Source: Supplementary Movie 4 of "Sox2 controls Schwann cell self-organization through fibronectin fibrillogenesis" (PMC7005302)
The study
The authors use the rat Schwann cell line RSC96, which has almost undetectable Sox2 protein, and make clones that overexpress Sox2 by retroviral infection. They compare the clones with wild-type cells to test how Sox2 affects cell behaviour and the surrounding matrix in culture.

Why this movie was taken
It shows one Sox2-overexpressing clone (SC Sox2/Cl2) in maintenance medium (DMEM with 10% serum); a companion movie shows wild-type cells. It is a single panel: a grey transmitted-light image with an overlaid blue signal, taken to be the cell tracker dye used to label the cells. Numbered coloured lines appear to be tracks of individual cells; their colours only tell cells apart. The legend gives 577 cells in frame 1, and one frame every 25 min for 4 hours; the file has 10 frames. No clock or scale bar is visible. The methods give a 10X objective for time-lapse imaging.

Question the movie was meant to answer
How do Sox2-overexpressing Schwann cells move and occupy the substrate over a few hours?

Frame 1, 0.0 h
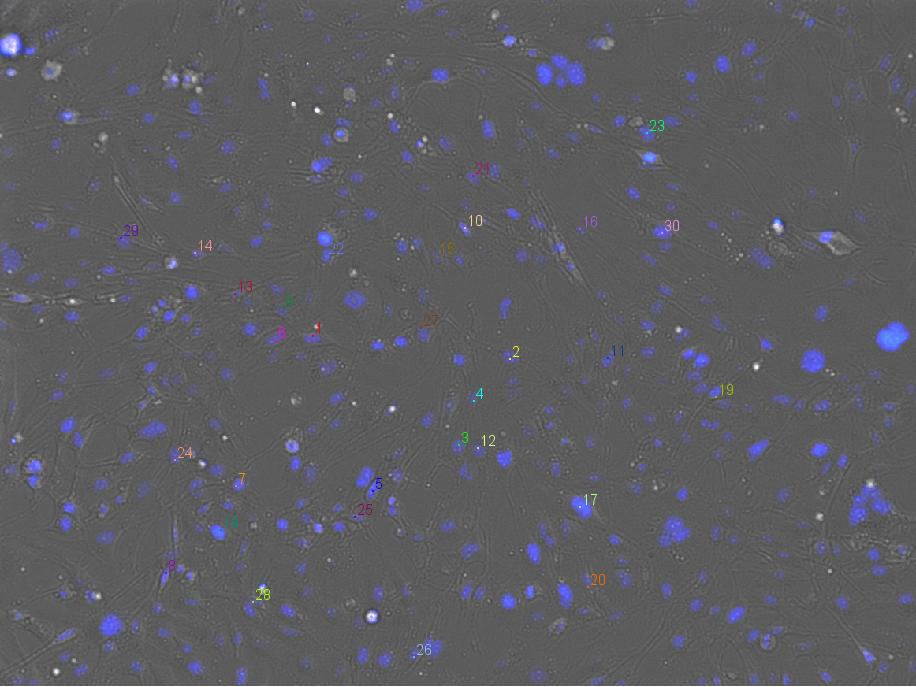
These are RSC96 Schwann cells carrying forced Sox2, a transcription factor the parental line barely makes. Schwann cells crawl by extending processes, gripping the matrix through integrins and contracting the cell body forward, while cadherin contacts with neighbours restrain or coordinate them. In injured nerve, other work places Sox2 in immature and repair Schwann cells, where it opposes myelination and, through N-cadherin, promotes clustering and collective migration. Sox2 could therefore alter movement through adhesion between cells, through the matrix they deposit, or both. The movie tests the outcome, since neither adhesion molecules nor matrix is labelled.

The population already occupies nearly the whole substrate, with 577 cells counted in the legend and labelled bodies spread across the field rather than gathered into a few islands. Most cells are probably well spread and thin, because their margins barely show in transmitted light; others are spindle-shaped, some aligned in strands. A few rounded, refractile cells could be dividing, dying or loosely attached. The label appears as compact, nucleus-like spots, so it marks position better than cell outline. Several large, lobed patches could be tight clusters or multinucleate cells. The numbered cells have only starting points, so their motility is still unknown.

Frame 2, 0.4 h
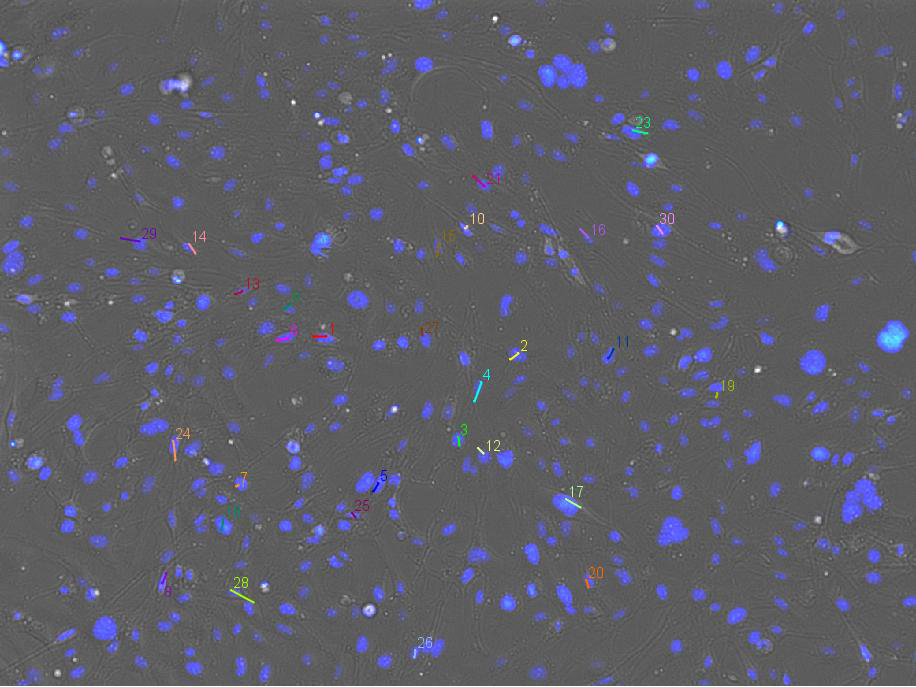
The Sox2 cells are crawling individually, with little shared direction. The numbered cells have already left short tracks pointing different ways: 1 and 29 move one way while 23 and 28 head roughly opposite, and 4 and 24 travel along another axis. Such scatter argues against stage drift or a coherent sheet flow. Most steps are about a nuclear length or less, but 4, 24 and 28 go farther than 7, 10 or 13, so motility is already uneven. Cell 28 is the least certain of these, because a nucleus also stays close to where its track began.

Cell 17 shows how a step is made: its body advances while a thin process trailing behind it lengthens, consistent with actomyosin pulling the body forward while the rear adhesions have yet to release. The large lobed patches keep their shape and have not dispersed; only the lower-right one shifts, by less than a nuclear length. Cluster and multinucleate cell remain indistinguishable.

Many more nucleus-like spots are visible, but the label brightened across the whole field, so this is probably staining or focus rather than proliferation.

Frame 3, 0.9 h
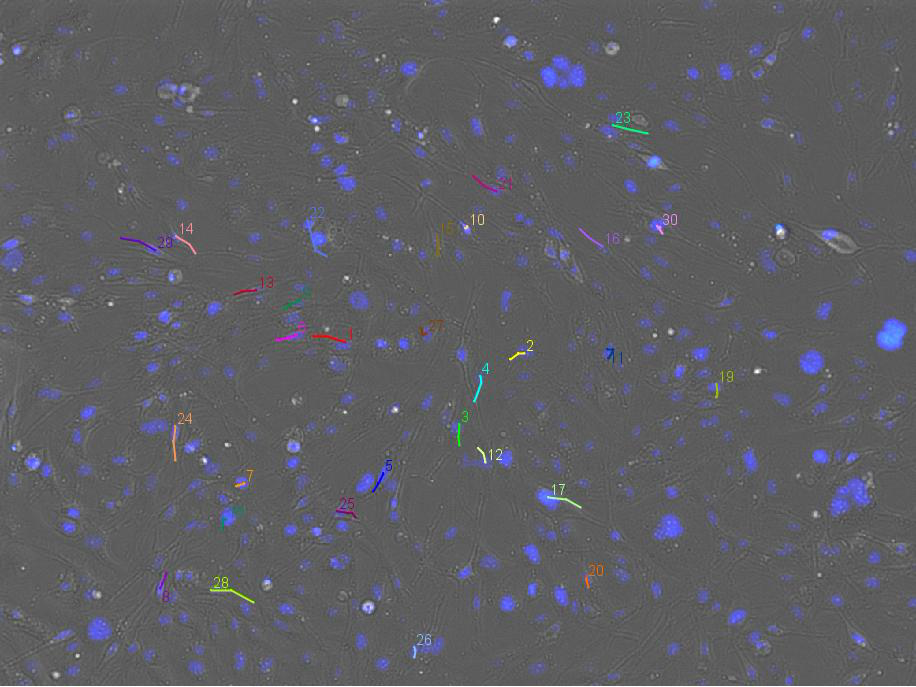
Many of the Sox2 cells are keeping their direction, which suggests a stable front and rear from one step to the next. Cells 1, 16, 23, 24 and 29 add second steps that broadly extend their first, along different axes. The track of 28 also runs on, but no labelled nucleus lies under its tip, so its path is doubtful here. Cell 11, however, turns sharply, cell 4 slows, and 10 and 20 hardly advance. Neighbour contacts or local adhesion probably contribute to this variation, but neither is labelled.

Cell 17 moves farther the same way, and the thin process behind it now runs to a neighbour that has stayed in place. It may be a contact with, or a process of, that neighbour rather than 17's own unreleased tail. The lobed patches remain intact, but the lower-right one has moved about 10 px, nearly a nuclear length and a typical step for a tracked cell, so it is crawling or being carried as a unit.

Near the upper left, the two refractile bodies, already side by side with a nucleus each at the start, round up as adjoining cells. They are probably daughters of a division finished before the movie, though a dying or detaching pair is not excluded. Label dims across the field, supporting an imaging or focus cause for the earlier brightening, not proliferation.

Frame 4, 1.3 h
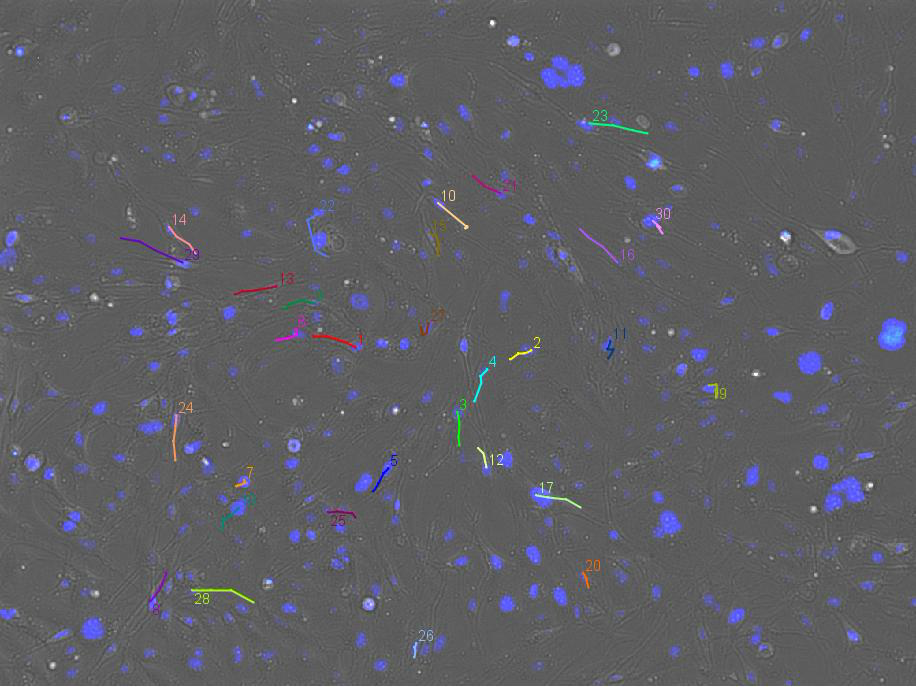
The Sox2 cells share space by passing one another. Cells 14 and 29 now travel in opposite directions through the same patch, and 29 has come close to where 14 began. Their nuclei passed roughly two nuclear lengths apart and their margins are too thin to see, so whether they touched is unknown; neither turned back. Cells 13, 16 and 23 persist on separate axes, so there is still no common flow.

Others change speed or heading: 17 and 24 slow, while 11 zigzags and 19 turns sharply. This stop-and-turn behaviour probably reflects fronts stalling or re-forming as adhesions and neighbour contacts change, though neither is labelled. Cell 10, nearly still before, makes one of the longest steps, about three nuclear lengths. Its nucleus has left the old place and reappears along the line of the thin process it had been extending, which fits a nucleus pulled up an established leading process, a mode described in migrating Schwann cells (PMC3522601).

The process behind 17 still reaches its stationary neighbour, so a contact that could hold it back remains plausible. The lobed patches stay intact, while the lower-right one keeps drifting.

The paired round cells at upper left look flatter and less refractile, which favours daughters respreading after division, but does not prove it.

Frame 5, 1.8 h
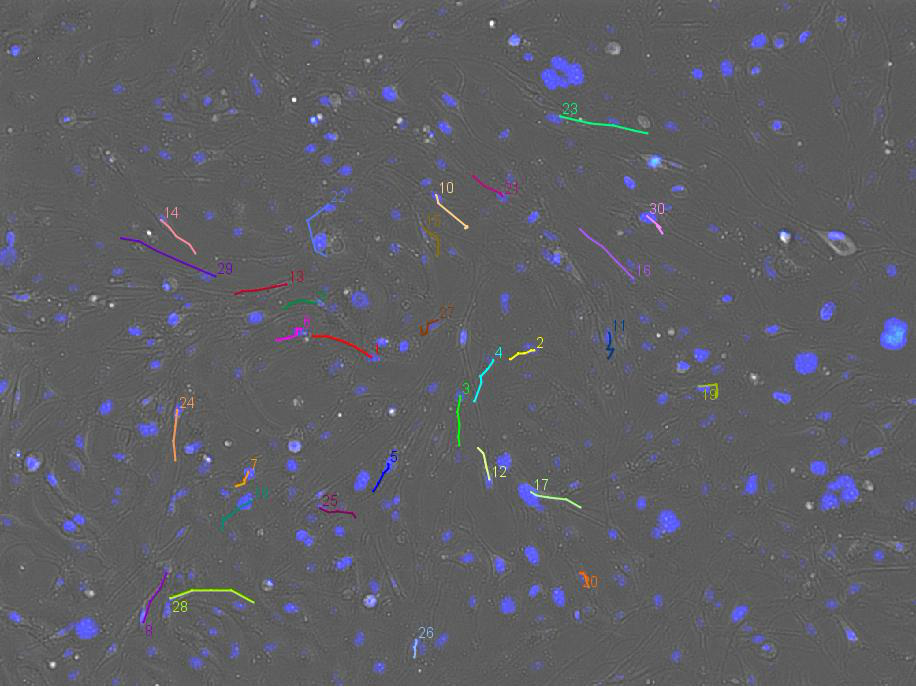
The Sox2 cells keep threading individually between neighbours, and nearby cells bend their paths more than they stop them. Cell 29 has now passed the place where 14 started while 14 goes on the opposite way, strengthening the reading that they slip past each other. Cell 1 curves alongside a nearly stationary neighbour without losing speed. Its front may be inhibited on the near side or guided by a neighbour's process or matrix; neither is labelled.

Persistence remains uneven. Cells 1, 16, 23 and 29 keep lengthening their paths, while 17 and 24 take shorter steps, 21 and 26 barely advance, and 19 heads off at an angle. A nucleus again lies beside the tip of 28, but it may not be the cell first tracked. Cell 10 follows its long jump with a short step, as expected once a nucleus nears the end of the process it was travelling along.

The upper-left pair is now flat, with nuclei slightly farther apart, further favouring respreading daughters. The lobed patches stay intact, although the lower-right one has by now drifted more than two nuclear lengths, so whatever holds its lobes together also survives its own movement.

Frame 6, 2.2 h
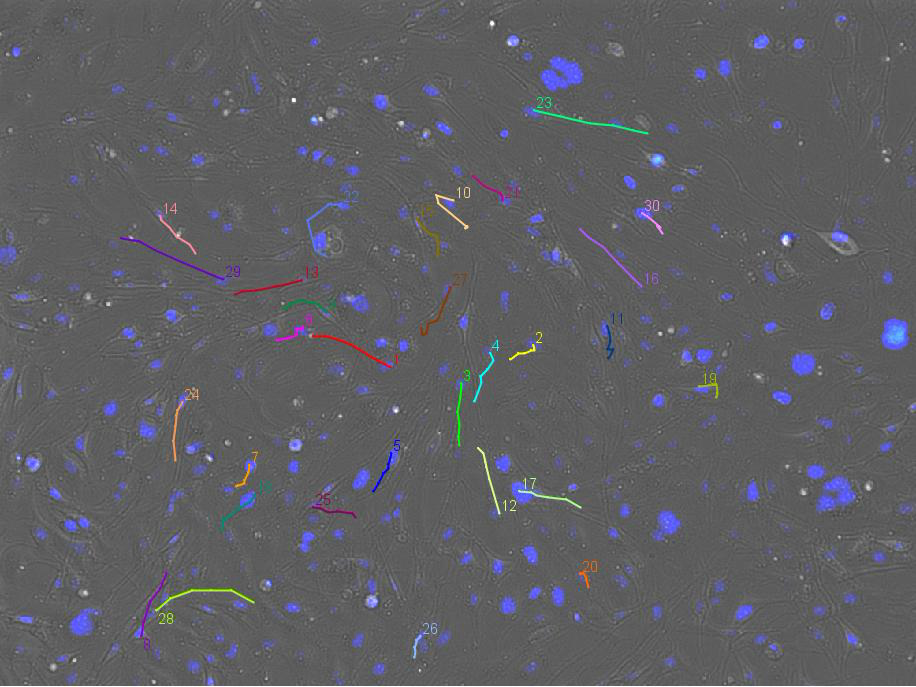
The Sox2 cells are switching between runs and pauses, rather than dividing into fixed fast and slow classes. Cell 27, which had mostly dithered, makes its longest step yet, and 12 runs on equally far; meanwhile 14 nearly stalls, 29 and 16 shorten their steps, and 2 and 4 turn. Probably each cell moves while one protrusive front dominates and pauses when that front collapses or competes with another. In isolated Schwann cells, collapsing the front does stop the cell body (PMC3522601), but no front is labelled here.

Cell 1 keeps its pace and passes below the nearer of two labelled neighbours that stay in place, so the curve beside them was a detour, not a block. The unlabelled matrix or neighbouring processes may guide the cell between 13 and 6, whose path arcs along curved strands. Cell 10 doubles back with a nucleus near its new position, so repolarisation is plausible.

The upper lobed patch stays in place while its lobes open around a central gap, and the lower-right one has drifted about two and a half nuclear lengths since the start with its lobes rearranged, so neither is rigid. Still, no cell clearly leaves them.

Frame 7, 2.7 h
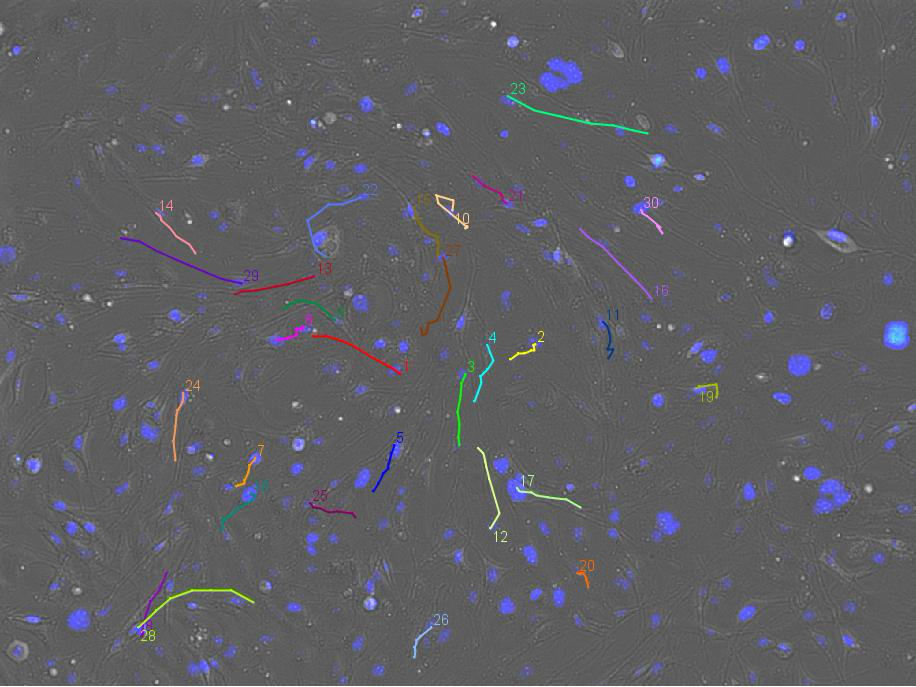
The Sox2 cells are moving into ground that neighbours recently vacated. Cell 29 reaches the place where 13 set out and follows the same direction along a strand of aligned processes, while 27 makes another long step to the starting point of the cell just ahead of it. Beside the neighbour linked to 17, another labelled cell has come in and its nucleus now almost touches the neighbour's. Contact guidance along processes or deposited matrix could produce this following, but neither is labelled, and crowding alone would make some paths coincide. The label of 13 itself is now too faint to confirm its later positions.

Run lengths vary: 22, 23 and 27 make long steps, so a dominant front can last across several 25-minute intervals, whereas 14 and 17 nearly stall, 1 slows and 12 turns. Cell 26, almost static early on, takes a clear step, again favouring switching over fixed classes. Cell 10 turns back towards its origin, so its travel has gained little ground.

The cell marked 28 arrives beside 8, but whether they adhere is untested. The lobed patches shed no cells; the upper one stays in place while the lower-right one continues its slow drift.

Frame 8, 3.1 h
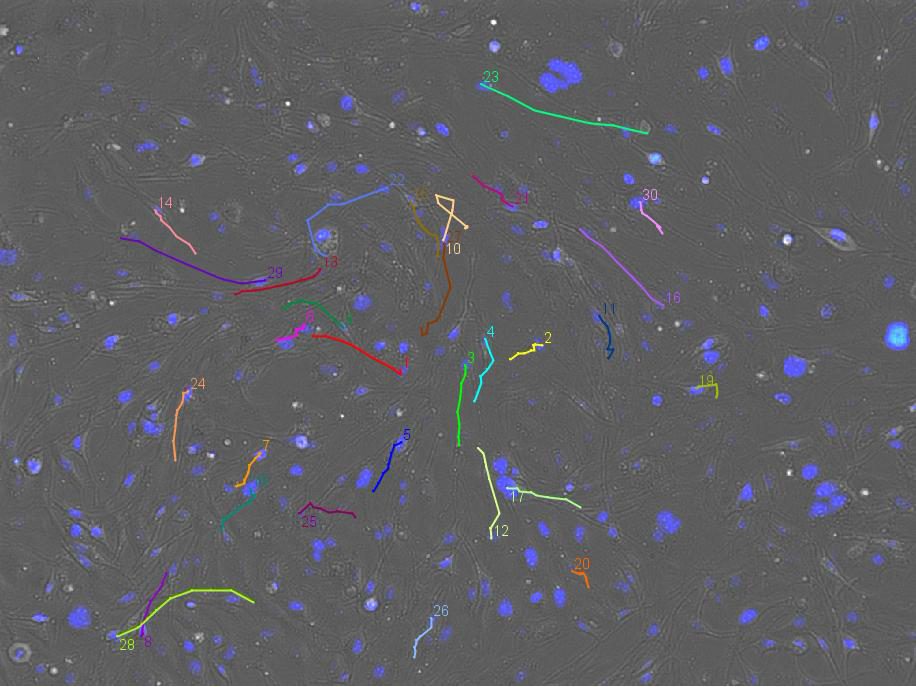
The tracked Sox2 cells remain a mixture of pausing and running cells, with no population-wide stop: the typical step is still a little under a nuclear length, as before. Cells 22, 23, 28 and 29 continue on separate headings, but 1, 14, 19 and 24 hardly advance, and 4, 5 and 12 make small steps. Fronts are probably stalling independently, because nothing suggests a shared stop.

The cell marked 28 moves beyond 8, which changes little, so their meeting was not a lasting bond. Any cadherin contact there was weak or quickly released. Cell 29 keeps following the route drawn for 13, consistent with guidance along the aligned processes or matrix. The newcomer beside 17's stationary neighbour now passes it and turns along the process that runs back towards 17, a second hint of such guidance.

Cell 10's new long step ends beside 27, where the label forms one elongated spot or two touching ones. Either two cells have met or one nucleus carries both numbers, so these identities are doubtful from here. The lobed patches still shed no cells.

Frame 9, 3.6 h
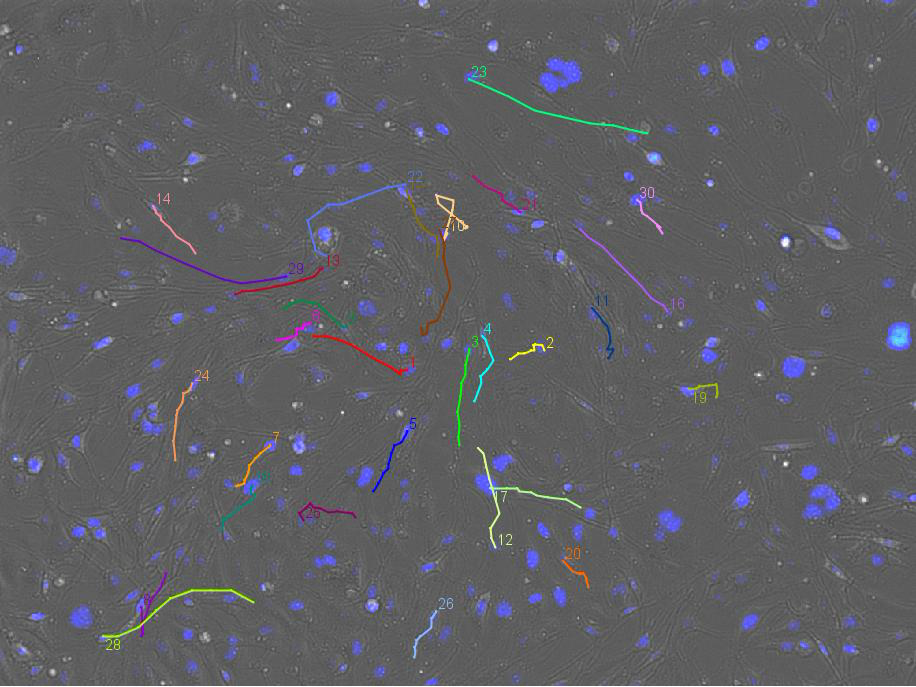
Several Sox2 cells that had paused are moving again, so individual pauses are brief. Cell 17, which had slowed over the past hour or so, makes a longer step on its original heading, and a clear gap opens between its nucleus and the one it had been abutting. A small nucleus that lay between them stays with the neighbour. Any contact was therefore releasable, which fits weak or short-lived adhesion or a front strong enough to pull away. Meanwhile the newcomer travels along the process behind 17 towards the place 17 started from, so that process, or matrix beside it, may serve as a track.

Cells 3, 5, 7 and 20 also step forward mostly along their earlier headings, so polarity probably survives a pause. Cells 22, 23, 28 and 29 persist, while 13 and 14 barely move and 25 turns back. Cell 8 reverses and starts to retrace its path. No other labelled nucleus nearby is unaccounted for, so a true reversal is likelier than a swap; repulsion after its meeting with 28 is one possible cause, since Schwann cells in culture do repel each other on contact (PMC11052573).

Cells 10 and 27 still end almost together, and their identities stay doubtful. The lobed patches shed no cells, and the lower-right one drifts on.

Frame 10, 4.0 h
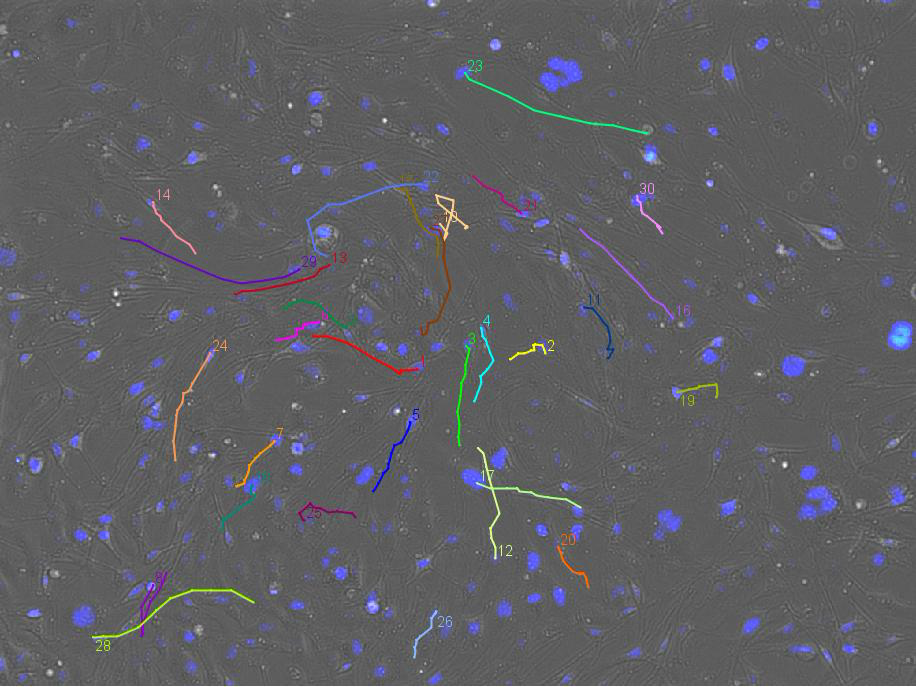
The Sox2 cells end the movie as they began, crawling individually across a fully occupied substrate. Cell 24, slow for several intervals, makes its longest step, about three nuclear lengths, veering only modestly, which supports polarity that outlasts a pause. Cell 17 advances again along its line, while the newcomer behind it reaches 17's starting point, as if using the same route. The neighbour 17 left looks elongated because the small nucleus has joined it. Cells 28 and 29 continue a little more slowly, whereas 2, 3, 14 and 26 barely move. Cell 8 comes most of the way back to its start and is now rounded and refractile, having either retracted or begun to round up for division; 10 and 27 remain nearly superimposed.

Over four hours, 23 and 29 covered three to four times the net distance of 21 or 26. The lobed patches neither dispersed nor visibly recruited tracked cells, and the lower-right one moved as far as 26, about four nuclear lengths, so it behaves as one slow migrating unit. Motility here is persistent but unevenly interrupted, probably by competing fronts and local contacts. Whether Sox2 causes this requires the wild-type movie, and adhesion or matrix roles need direct labelling.

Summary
RSC96 Schwann cells expressing forced Sox2 crawl by extending a front, gripping the substrate and pulling the body along, while neighbours and aligned processes probably shape their paths. They filled most of the substrate at 0.0 h, and by 0.4 h the tracked cells were moving on scattered headings. At 1.3 h the nucleus of 10 jumped about three nuclear lengths along its own thin process. From 1.3 to 1.8 h, cells 14 and 29 passed each other. Cells ran and paused: 17 slowed from 1.8 to 3.1 h, then took longer steps on its original heading and separated from a neighbour. At 2.7 h, cell 29 entered the route drawn for 13; the cell marked 28 met 8, then moved on by 3.1 h, and 8 reversed from 3.6 h. By 4.0 h, cells 23 and 29 had net displacements three to four times those of 21 and 26. The lobed patches shed no visible cells, and the lower-right one drifted about four nuclear lengths as a unit. Fronts competing within each cell probably cause the pauses, but no front, adhesion or matrix molecule is labelled.

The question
The movie answers this partly. Sox2-overexpressing cells move mainly as individuals, persistently but with interruptions, in different directions and past neighbours. The 0.9, 2.2 and 4.0 h frames show this through lengthening, divergent tracks, most of them nearly straight. The cells occupy the substrate as a broad, crowded population, with nuclei initially spaced more evenly than chance: they neither gather into new islands nor migrate as a sheet, although a few compact patches persist. In the companion wild-type movie the cells are compact spindles with bare substrate between them, and many tracks fold back sharply, whereas here only 8 and 10 clearly do. That suggests flatter, more directional cells with Sox2, but it is one field per condition with tracks chosen by the authors. About 30 of 577 cells are tracked; 28 has no labelled nucleus under its tip at 0.9 and 1.3 h, 13 becomes too faint to follow, and 10 and 27 may be confused from 3.1 h. Variable label and focus prevent judging density change, and without a scale bar absolute speed is unavailable.

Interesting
1. The lobed patches hold together while their lobes rearrange: the upper one opens from a compact group towards a horseshoe by 2.2 h without moving, and the lower-right one drifts steadily. Moving as a unit favours multinucleate or giant-nucleus cells, but adherent clusters are possible. Very large labelled patches were more numerous here than in the wild-type field (five against one at the start). I am confident of their persistence, not their nature or Sox2 dependence. Membrane and N-cadherin staining, with counts in several clones, would test both.

2. Cells reuse routes. Cell 29 runs close to 13's drawn path from 2.7 to 4.0 h, and an unnumbered cell follows the process behind 17 to 17's starting point from 3.1 to 4.0 h. Aligned processes or deposited matrix may guide them, though crowding could produce the overlap; confidence is low to moderate. Live fibronectin imaging, decellularised matrix or integrin blocking would test guidance.

3. Cells 17 and 24 resume similar headings after slowing, suggesting that polarity outlasts a pause. Confidence is moderate, because 25-minute sampling misses short turns and external tracks could also preserve direction. Faster imaging of actin and Rac activity, on uniform and patterned substrates, could separate internal memory from guidance.

